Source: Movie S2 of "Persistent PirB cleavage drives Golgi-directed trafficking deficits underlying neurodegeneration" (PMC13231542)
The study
The authors ask whether PirB, the mouse counterpart of human LILRB2, is cut by proteases in Alzheimer's disease models, and whether the resulting C-terminal fragment affects trafficking inside neurons.

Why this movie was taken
It compares vesicle traffic in cultured hippocampal neurons from PirB knockout mice, in the axon region next to the cell body. Neurons were transfected on day 3 in vitro with NPY-mCherry, a marker of secretory vesicles, plus one construct, and imaged live 48 h later. The signal is shown in cyan, presumably NPY-mCherry in false colour; the constructs also carry cytoplasmic GFP, which does not appear to be shown separately. Four labelled panels: Vector (top left), PirB-FL, full-length (top right), PirB-mut, a cleavage-resistant mutant (bottom left), PirB-CTF, the C-terminal fragment alone (bottom right). Images were taken every 1 s; the printed clock runs from 0:00 to 2:00 (min:s). The scale bar length is not stated for the movie (10 µm in the matching figure).

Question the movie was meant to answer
How do NPY-mCherry puncta move along the axon, in which directions and how fast, and does this differ between the four constructs?

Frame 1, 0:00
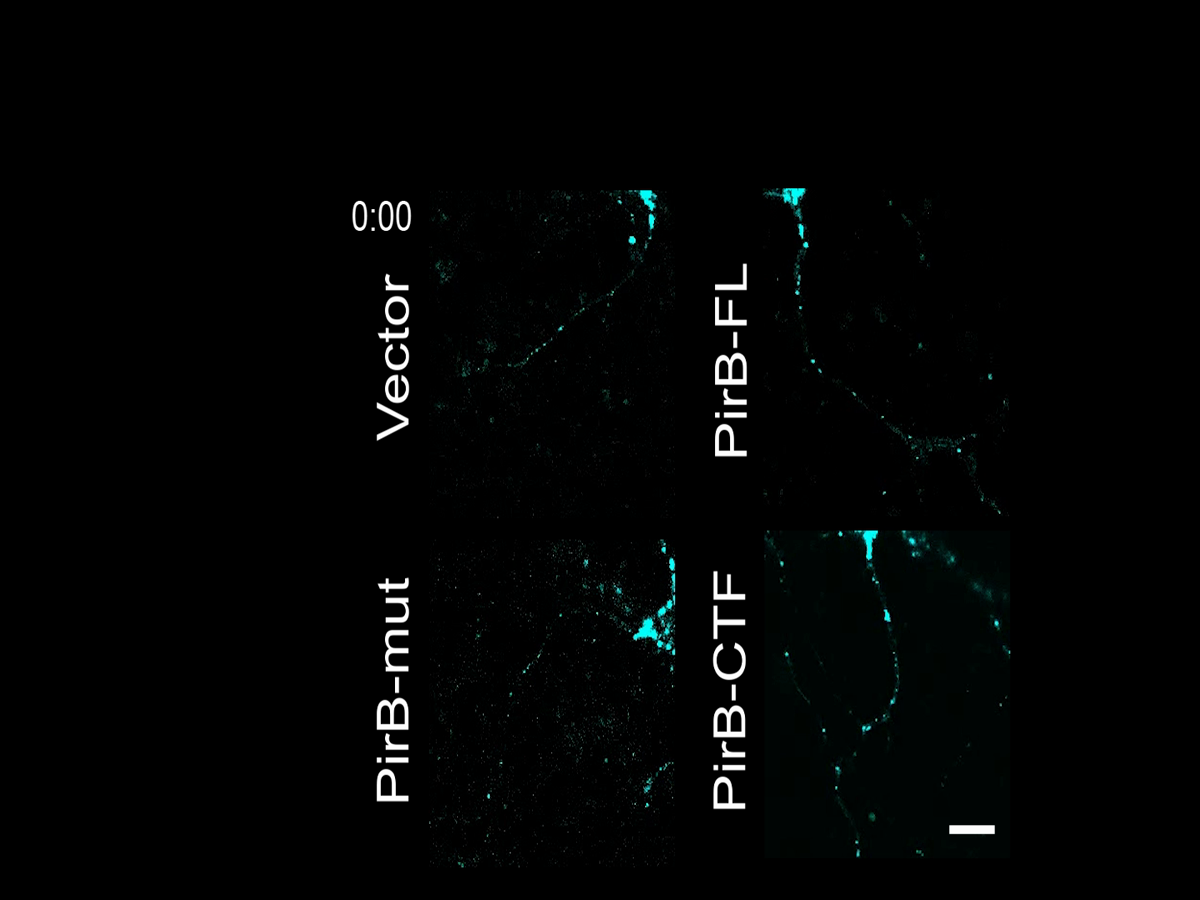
Each panel follows a young hippocampal neuron sending neuropeptide cargo out of its cell body. Secretory (dense-core) vesicles bud from the Golgi, carrying NPY-mCherry in their lumen, and enter the axon. In other neurons, kinesins, chiefly KIF1A, haul them outward along microtubules whose plus ends point toward the axon tip, and dynein brings them back; vesicles also pause or reverse when motors detach or compete. Because these cells lack their own PirB, the construct is the only source of it. Comparing full-length, cleavage-resistant and fragment-only PirB therefore asks whether the C-terminal fragment itself alters this transport.

At the start, the vesicle pool is steeply graded in all four neurons: NPY-mCherry saturates at the cell body or its nearest processes, then breaks into separate puncta along a thin neurite, as expected if packed cargo is exported piecemeal. The vector axon holds small, faint puncta and the PirB-FL axon well-spaced ones. The PirB-mut axon is hard to trace, with few puncta above noise. The PirB-CTF axon carries brighter puncta, some in clumps that could be stalled vesicles or merely several passing together. Expression and contrast probably differ between cells, so brightness cannot rank the constructs, and one still reveals neither direction nor speed.

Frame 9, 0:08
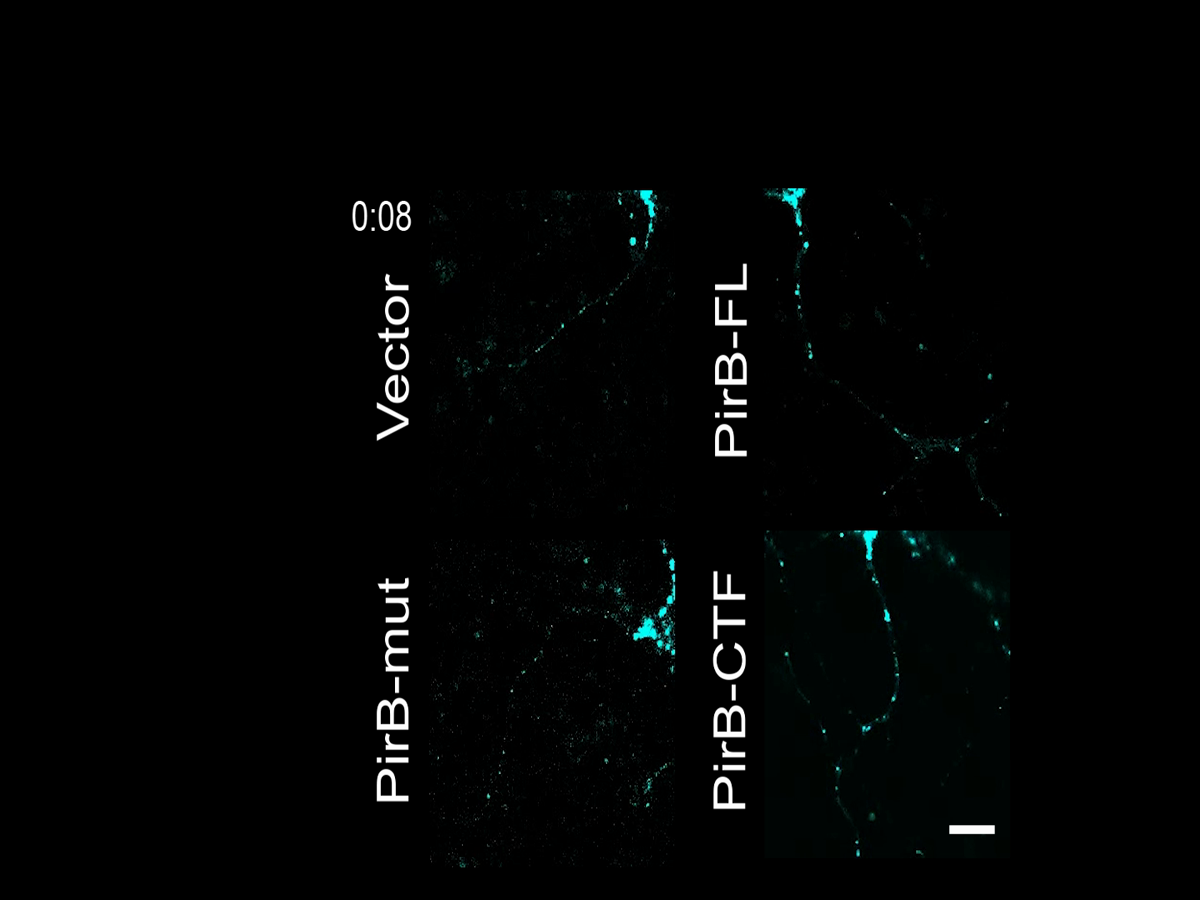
Transport already runs in both directions, at very different speeds, as expected if kinesin and dynein each engage only part of the NPY cargo. In the PirB-FL axon a small vesicle leaves the group near the soma at about 0:02 and runs outward by over one scale bar by 0:08, roughly 2 µm/s if the bar is 10 µm, which suits a kinesin run. Meanwhile the two vesicles at the bend close up by 0:04 and creep slightly inward. The similar-looking pair at 0:08 is therefore the outward newcomer beside the original cargo, not one pair shifting back as a unit. Vesicles near the soma hold still.

In the PirB-CTF axon the brightest clumps keep nearly the same positions, which favours paused or tethered vesicles over several passing together; a fainter vesicle between them moves inward by at least a third of a bar. The vector chain shows only small inward shifts. The PirB-mut axon can now be followed as a curved row of faint puncta: its distal punctum is stationary while a lone vesicle soma-ward of it starts inward. Eight seconds is too short to separate a lasting stall from an ordinary pause.

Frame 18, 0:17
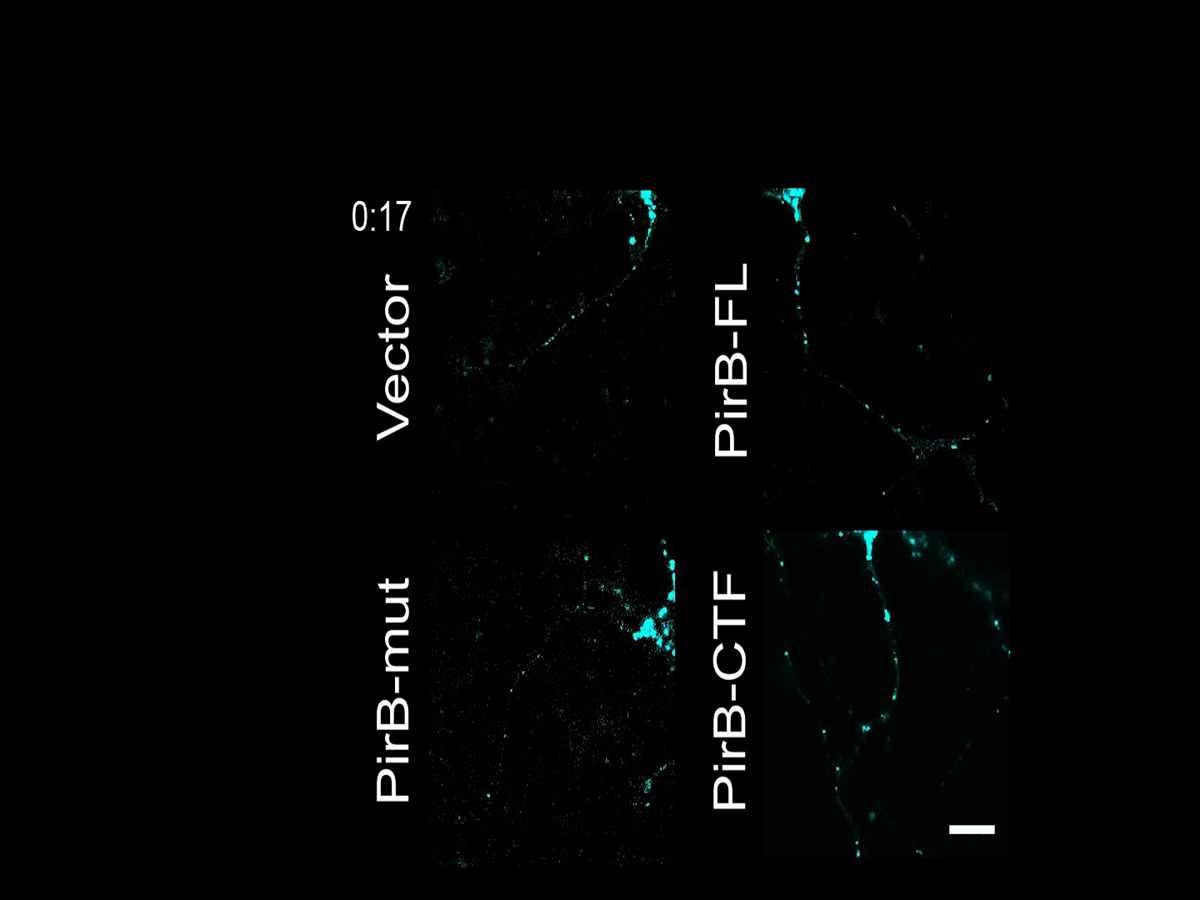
Kinesin-driven delivery and dynein-led return now cross in the PirB-FL axon. The outward vesicle passes the bend by 0:10 and covers about another one and a half scale bars by 0:17, close to 2 µm/s if the bar is 10 µm. The vesicles at the bend meanwhile creep inward by about a quarter of a bar, while puncta nearer the soma hold still. In the PirB-mut axon the lone vesicle soma-ward of the stationary distal one moves inward in small steps by about a third of a bar, with two vesicles nearer the soma fixed. These inward speeds, about 0.3–0.4 µm/s, are slower than the mean of about 1 µm/s for such vesicles in other mouse hippocampal neurons (PMC7447270); brief pauses or opposing motors could explain this.

In the vector axon one bright vesicle lets go at about 0:10 and moves inward by a third of a bar.

In the PirB-CTF axon the clumps near the soma and at the bend have held for 17 s. A fainter vesicle finishes a quick inward run by 0:11 and then almost stops, so motors can still move some cargo. Stationary vesicles in PirB-FL and PirB-mut show that pausing alone does not distinguish the fragment.

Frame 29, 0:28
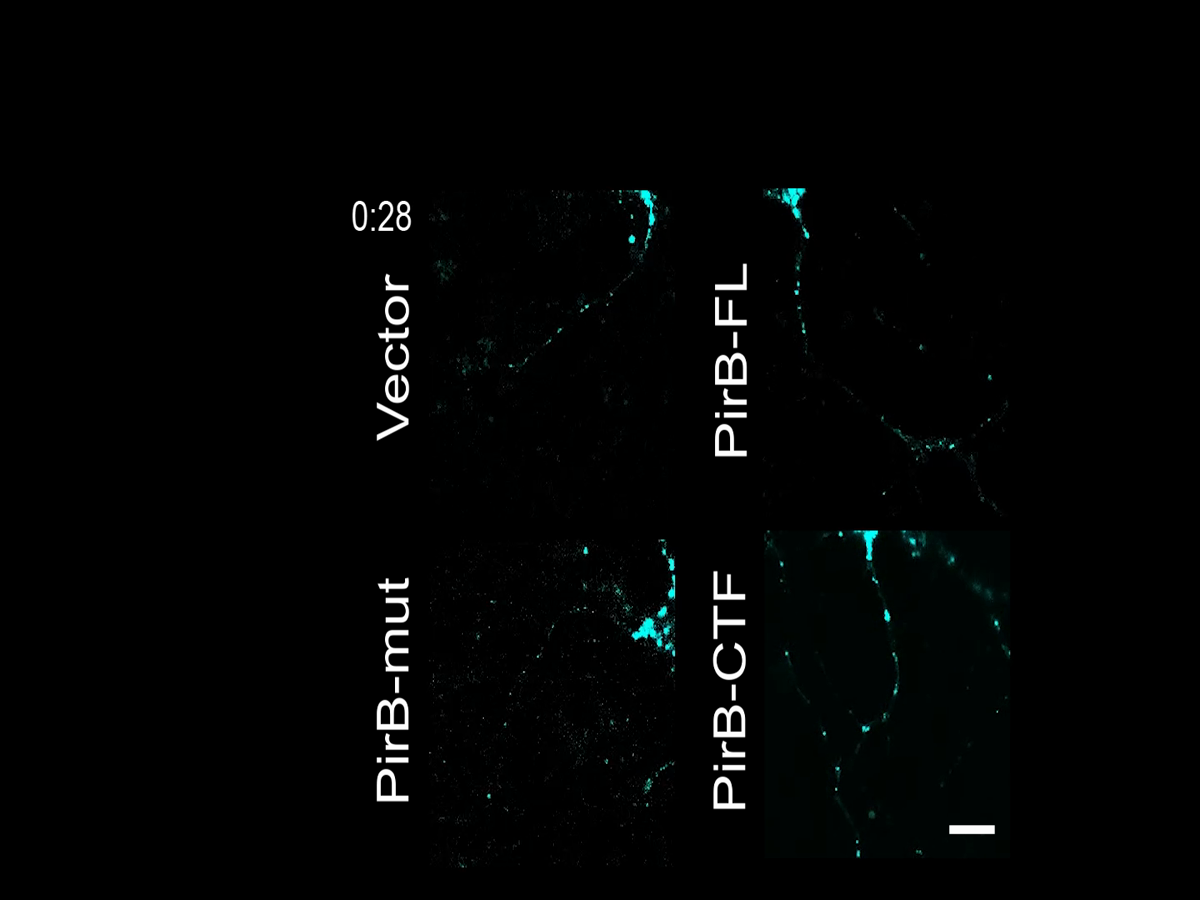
Slow return toward the soma continues in all four neurons, which fits dynein-led transport. The lone PirB-mut vesicle moves about a quarter of a scale bar inward, most of it by 0:24, then nearly stops, while the distal vesicle never moves. This move-then-halt pattern suits intermittent motor engagement or opposing kinesin pulls. The PirB-FL vesicles soma-ward of the bend keep creeping inward by about a third of a bar. In the vector axon two middle vesicles shift toward the soma by about a third to half a bar, while a more distal one stays in place, so the whole axon is not drifting.

Outward delivery is clear in the PirB-FL axon: the fast vesicle passes the stationary punctum before the branches at about 0:20 and enters the branching region by 0:28, still at about 1.5 µm/s if the bar is 10 µm.

In the PirB-CTF axon the largest clump near the soma, the one at the bend and those beyond it stay in place. A bright clump between them does not: it has now crept inward by about a quarter of a bar, at only about 0.1 µm/s. The cargo here is slow rather than wholly locked, though this is a single cell.

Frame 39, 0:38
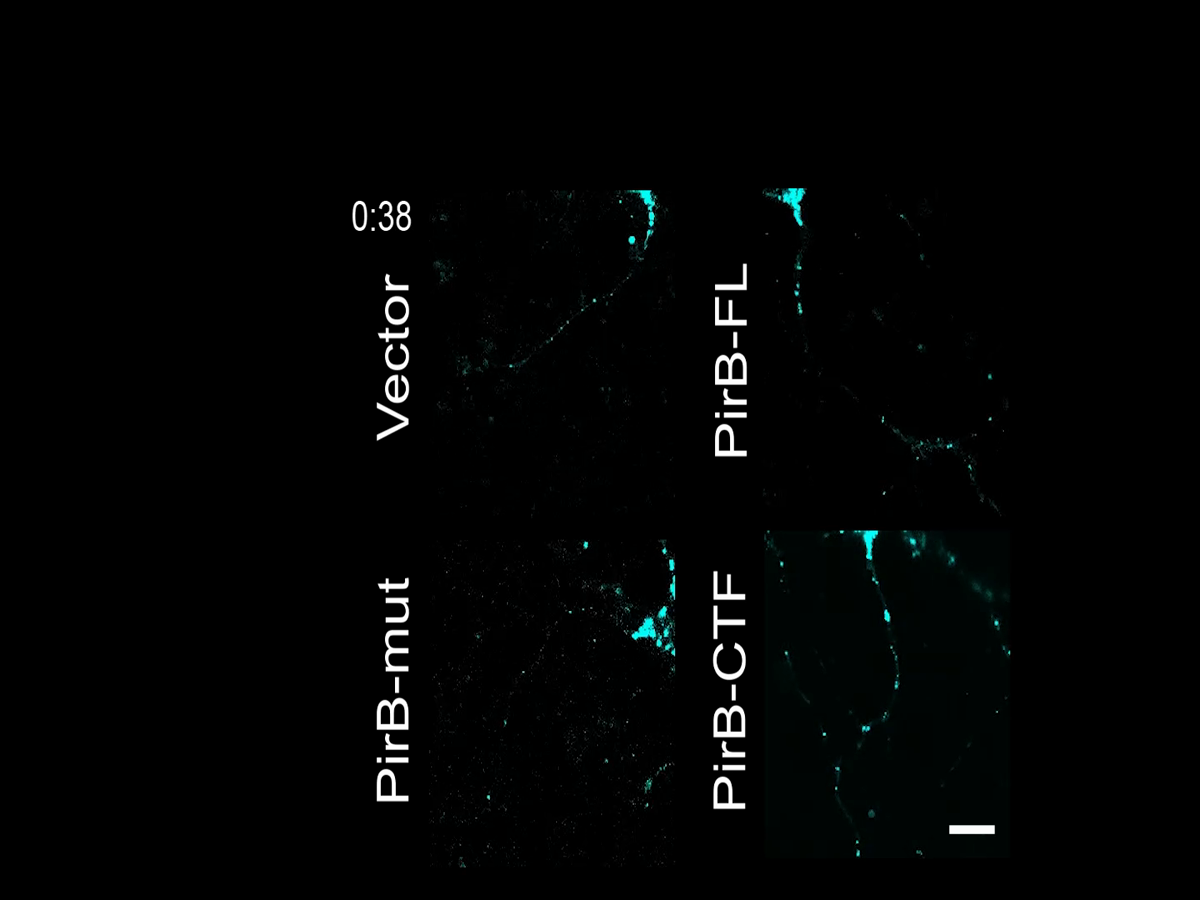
Inward creep and outward departure now happen side by side. In the vector axon two middle vesicles advance another sixth to fifth of a scale bar inward, the leading one then stalling from about 0:35, between puncta that hold still; this argues for dynein-led creep rather than drift. In the PirB-FL axon the inward pair covers about half a bar and closes on stationary cargo nearer the soma.

At the PirB-FL soma exit one cargo mass splits in behaviour. From 0:34 the large bright punctum withdraws into the cell body, while a smaller vesicle that had come up beside it heads outward at about 1.5 µm/s if the bar is 10 µm, probably on kinesin. The earlier fast vesicle has meanwhile crossed the branching region into the lower branch.

The lone PirB-mut vesicle remains halted for all 10 s, turning its slowdown into a real pause. Nearer the soma a vesicle that had waited since about 0:08 starts inward at about 0:33, and another finishes an inward run at 0:35 and parks.

The PirB-CTF clumps near the soma and at the bend have held for 38 s, but the bright clump between them continues its slow inward creep, now about two-fifths of a bar in all.

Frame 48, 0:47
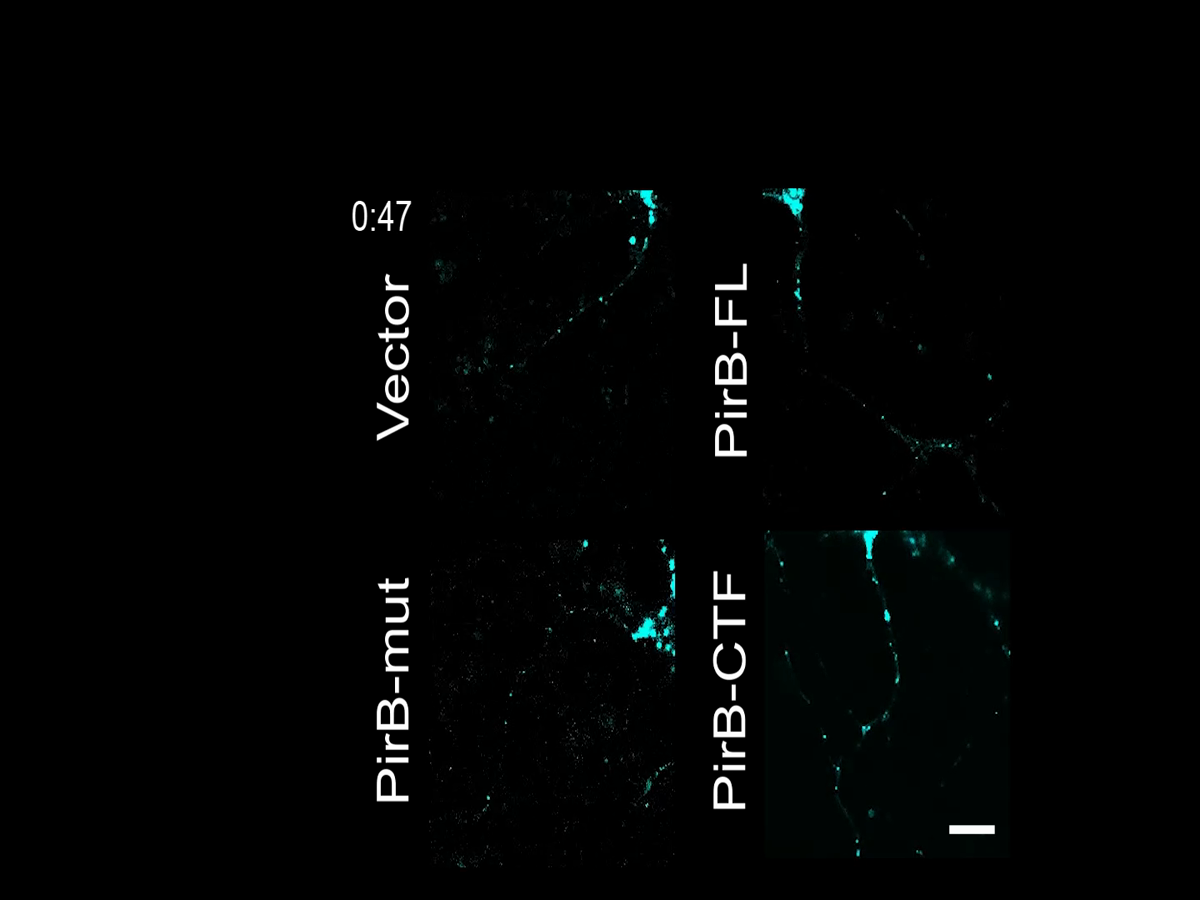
Dynein-led return continues in all four neurons, among vesicles that stay parked. In the PirB-FL axon the moving pair slides past one stationary vesicle, which remains where it was, and draws up against the next by 0:46. The tighter group is thus returning cargo arriving at parked cargo. An outward vesicle from the soma reaches the same group by about 0:44, where it can no longer be told apart. Beyond the bend another vesicle, which left the area before the branches at about 0:30, runs inward past a parked one, gaining roughly half a scale bar in this interval.

In the vector axon three middle vesicles edge inward, by about a tenth to a quarter of a bar, while the distal one stays fixed.

The PirB-mut vesicle that halted at about 0:24 remains paused, and its soma-ward neighbour only jitters in place. Nearer the soma the vesicle that set off at 0:33 keeps moving inward, by about a third of a bar.

The PirB-CTF clumps near the soma and at the bend have held for 47 s, while the bright one between them has crept inward by half a bar in total. Lasting pauses in PirB-mut again show that stalling is not unique to the fragment.

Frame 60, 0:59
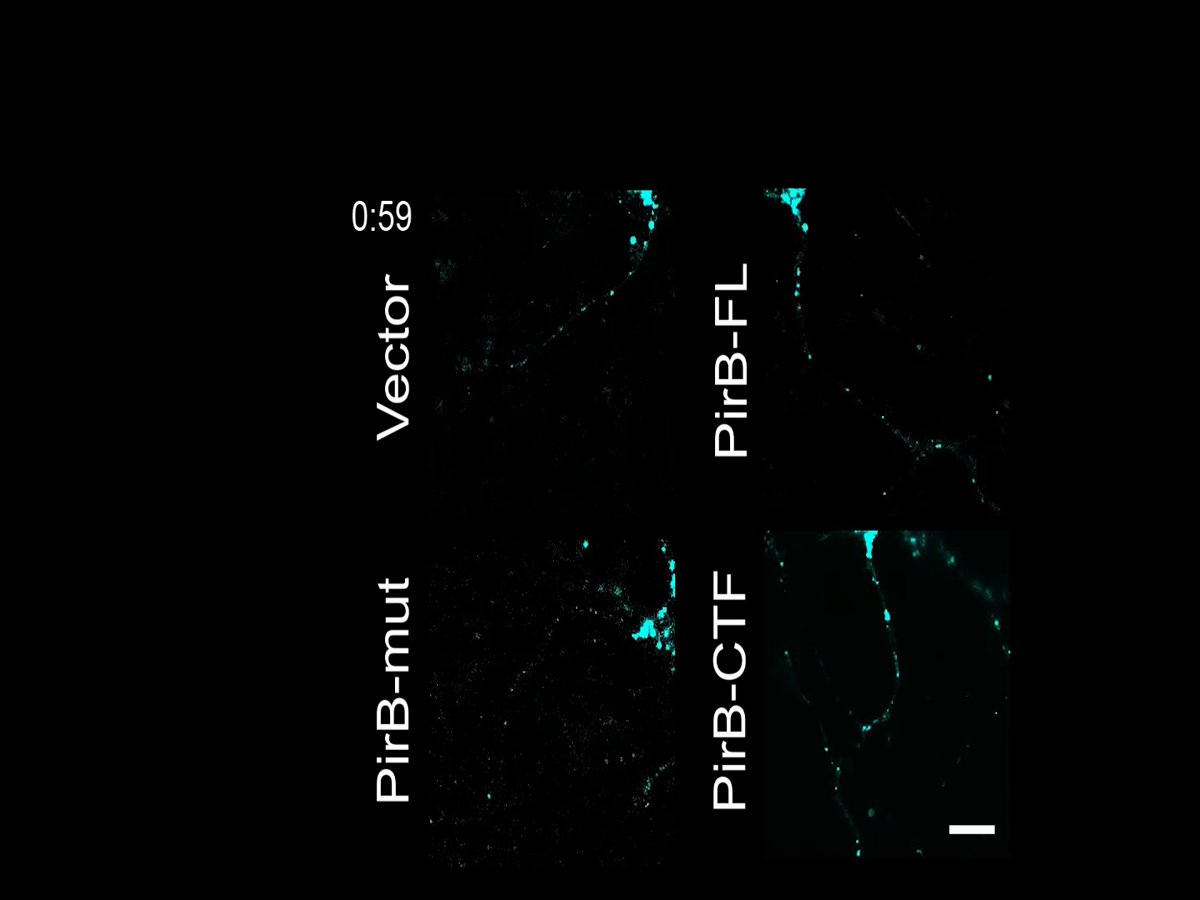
Outward delivery becomes easy to see in the PirB-FL neuron, probably because kinesin carries one vesicle on from the cargo gathered near the soma. It emerges at about 0:48 and reaches the bend by 0:59, just over one scale bar in 11 s, or about 1.1 µm/s if the bar is 10 µm. The group also loosens toward the soma, as returning vesicles leave the parked one inward. A bright mass pushes out at the soma exit, suggesting fresh export. Past the bend, the vesicle that has been running inward since 0:30 stops at about 0:57, after about one and a half bars at some 0.5 µm/s.

In the vector axon two middle vesicles move a further third to two-thirds of a bar inward while the distal one holds. The PirB-mut vesicle halted at 0:24 is still parked; vesicles nearer the soma drift inward.

In the PirB-CTF axon the bright creeping clump stops at about 0:53, having moved just over half a bar in all, while the clumps near the soma and at the bend have held for 59 s. A small vesicle reaches the clump nearest the soma from further out. In a neurite that joins this axon beyond the bend, another vesicle moves about a quarter of a bar toward the junction.

